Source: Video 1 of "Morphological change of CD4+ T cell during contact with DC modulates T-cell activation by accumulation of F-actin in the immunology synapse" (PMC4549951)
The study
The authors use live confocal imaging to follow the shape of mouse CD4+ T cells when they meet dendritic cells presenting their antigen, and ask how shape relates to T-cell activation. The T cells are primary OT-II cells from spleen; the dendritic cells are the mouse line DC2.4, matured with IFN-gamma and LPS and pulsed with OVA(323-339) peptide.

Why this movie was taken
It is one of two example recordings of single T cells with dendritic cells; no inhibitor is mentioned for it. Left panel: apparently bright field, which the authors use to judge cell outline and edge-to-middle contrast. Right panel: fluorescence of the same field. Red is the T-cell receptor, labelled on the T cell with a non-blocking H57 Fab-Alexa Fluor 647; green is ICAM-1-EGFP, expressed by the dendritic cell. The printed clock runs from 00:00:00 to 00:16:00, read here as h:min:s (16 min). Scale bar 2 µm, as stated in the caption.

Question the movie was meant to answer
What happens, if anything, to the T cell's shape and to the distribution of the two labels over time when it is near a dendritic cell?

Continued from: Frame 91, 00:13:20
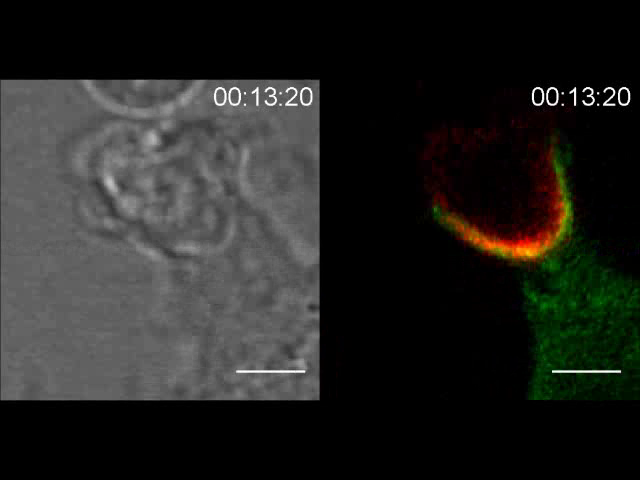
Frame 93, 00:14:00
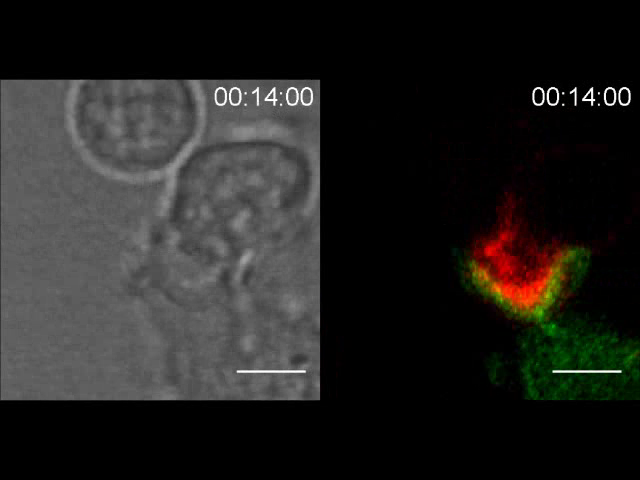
The T cell pulls most of its body out of the wrapped contact while its TCR-rich base stays with the dendritic cell. Correcting for field drift of about 1.6 µm, the body moves roughly 3 µm obliquely away from the base, to beside the round neighbour, and bright field shows a crisp, rounded body above a ridged, low-contrast region. Cortical contraction against an adhesive anchor, probably LFA-1 on ICAM-1, could squeeze it out this way, although the sharper outline partly reflects focus.

The contact narrows from a broad cup to a V, its ICAM-1 length falling from about 6.5 to 5 µm. TCR thickens inside it, with a dense fold on one flank and a strand leading into the body. Membrane is probably being gathered as the cup shrinks, so the extra TCR need not be newly recruited receptor. ICAM-1 lies mainly outside TCR, in a wider, dimmer band joined to the dendritic body by a narrow neck. This suggests that the later TCR patch began as a crumpled cup rather than a flat bull's-eye.

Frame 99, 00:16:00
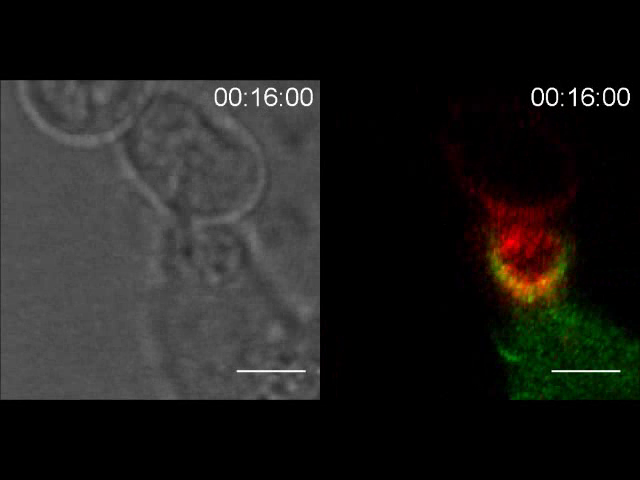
The T cell splits into a rounded body and a small knob held by the dendritic cell. At 00:14:40 the crumpled V opens into a smooth, hollow TCR cup beneath a ridged body. By 00:15:20 the body has narrowed and lined up with the cup, and by 00:16:00 bright field shows a crisp oval about 4.5 µm long, pinched off from a granular knob about 2 µm wide. Cortical contraction at the neck, pulling against LFA-1 bound to ICAM-1, probably shapes it. A T-cell protrusion pushed into the dendritic cell is an alternative; invasive T-cell pseudopodia are described in early synapses (PMC5404712).

TCR runs from the knob through the neck into a faint outline around the body, so the two remain one cell at this time and receptor is strongly concentrated in the knob. The round neighbour shows little or no TCR, so this outline is not general glow. The hollow fills with TCR as the cup narrows from about 3 to 2.3 µm; membrane folding, a glancing section or internalisation could each do this. ICAM-1 still wraps the base and flanks.

This explains the bright-field mismatch at 00:16:40 at least partly, as a TCR-rich knob beside a TCR-poor body. But the outline seen here was not detectable there, so by then the body had lost more label, left this plane, or separated from the knob.

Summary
A CD4+ OT-II T cell can recognise OVA peptide-MHC on a dendritic cell through its TCR, while LFA-1 binding to ICAM-1 can hold the cells together. Cortical actin and myosin probably drive the shape changes.

At 00:00:00 the T cell is round, separate and ringed by TCR. After a brief approach and retreat, it touches the dendritic cell at 00:04:40 and has a broader contact by 00:05:20. It turns angular at 00:06:40 and pear-shaped at 00:08:40, while ICAM-1 forms a cup about 6 µm long. By 00:10:40-00:11:20 ICAM-1 lines both flanks as a U of roughly 9 µm, probably a wrapping dendritic veil. From 00:12:00 TCR concentrates at the anchored base. Between 00:14:00 and 00:16:00 the contact narrows and the T cell divides its shape into a TCR-poor body and a TCR-rich knob, joined by a neck.

The displayed clock continues past the stated 16 min. The body swings away by 00:20:40, returns by 00:24:40 and is cleft into two lobes at 00:31:20, while the TCR-ICAM-1 contact persists. From 00:16:40 the body shows no detectable TCR outline of its own.

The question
The T cell changes from round to repeatedly elongated and constricted after contact, rather than settling into one flattened shape. The companion recording's T cell flattens against its partner without such a knob, so this is not the only outcome. TCR goes from a whole-surface ring (00:00:00) to a concentrated patch at the contact (00:16:00, 00:24:40). ICAM-1 goes from broad dendritic signal to an arc closely apposed to TCR (00:10:00), then a compact cup or rim.

The movie answers clearly for shape and overall relocation of both labels up to 00:16:00. It answers only partly for synapse organisation, and after 00:16:40 it does not prove that body and knob are still one cell. The ringed TCR disc at 00:26:40-00:28:00 is transient and could be a knob in cross-section. Focus, folding, bleaching and display scaling limit intensity comparisons, and by the stated bar the cell is small for a mouse T cell, so sizes are relative. With one cell, no antigen-free control and no activation reporter, neither antigen dependence nor activation is shown.

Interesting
1. The T-cell body moves about 4 µm while the TCR-rich knob stays anchored (00:17:20-00:20:40), repeatedly abutting it. Adhesion may outlast attempted migration, with actomyosin contraction forming the neck. I am confident the knob is anchored, less that it stays joined: T cells can leave TCR-rich membrane on partners (PMC6128830), though in submicrometre particles. Test with a T-cell membrane marker in three dimensions, acute myosin inhibition and LFA-1 blockade.

2. The dendritic cell probably wraps the T cell (00:08:00-00:13:20), reaching both flanks, so the partner may actively build the contact. Dendritic actin regulation supports ICAM-1 polarisation and contact area elsewhere (PMC5404712). I am moderately confident, because stacked or captured membrane could also brighten ICAM-1. Test with a neutral dendritic membrane marker, volumetric imaging and actin disruption in the dendritic cell alone.

3. TCR fills the once-hollow cup (00:14:40-00:16:00), and small mixed spots lie within the dendritic cell around 00:30:40. Receptor may be internalised or transferred, but folded membrane and older debris are equally plausible, so confidence is low. Test by quenching surface Fab, correlative electron microscopy and a comparison with unpulsed dendritic cells.

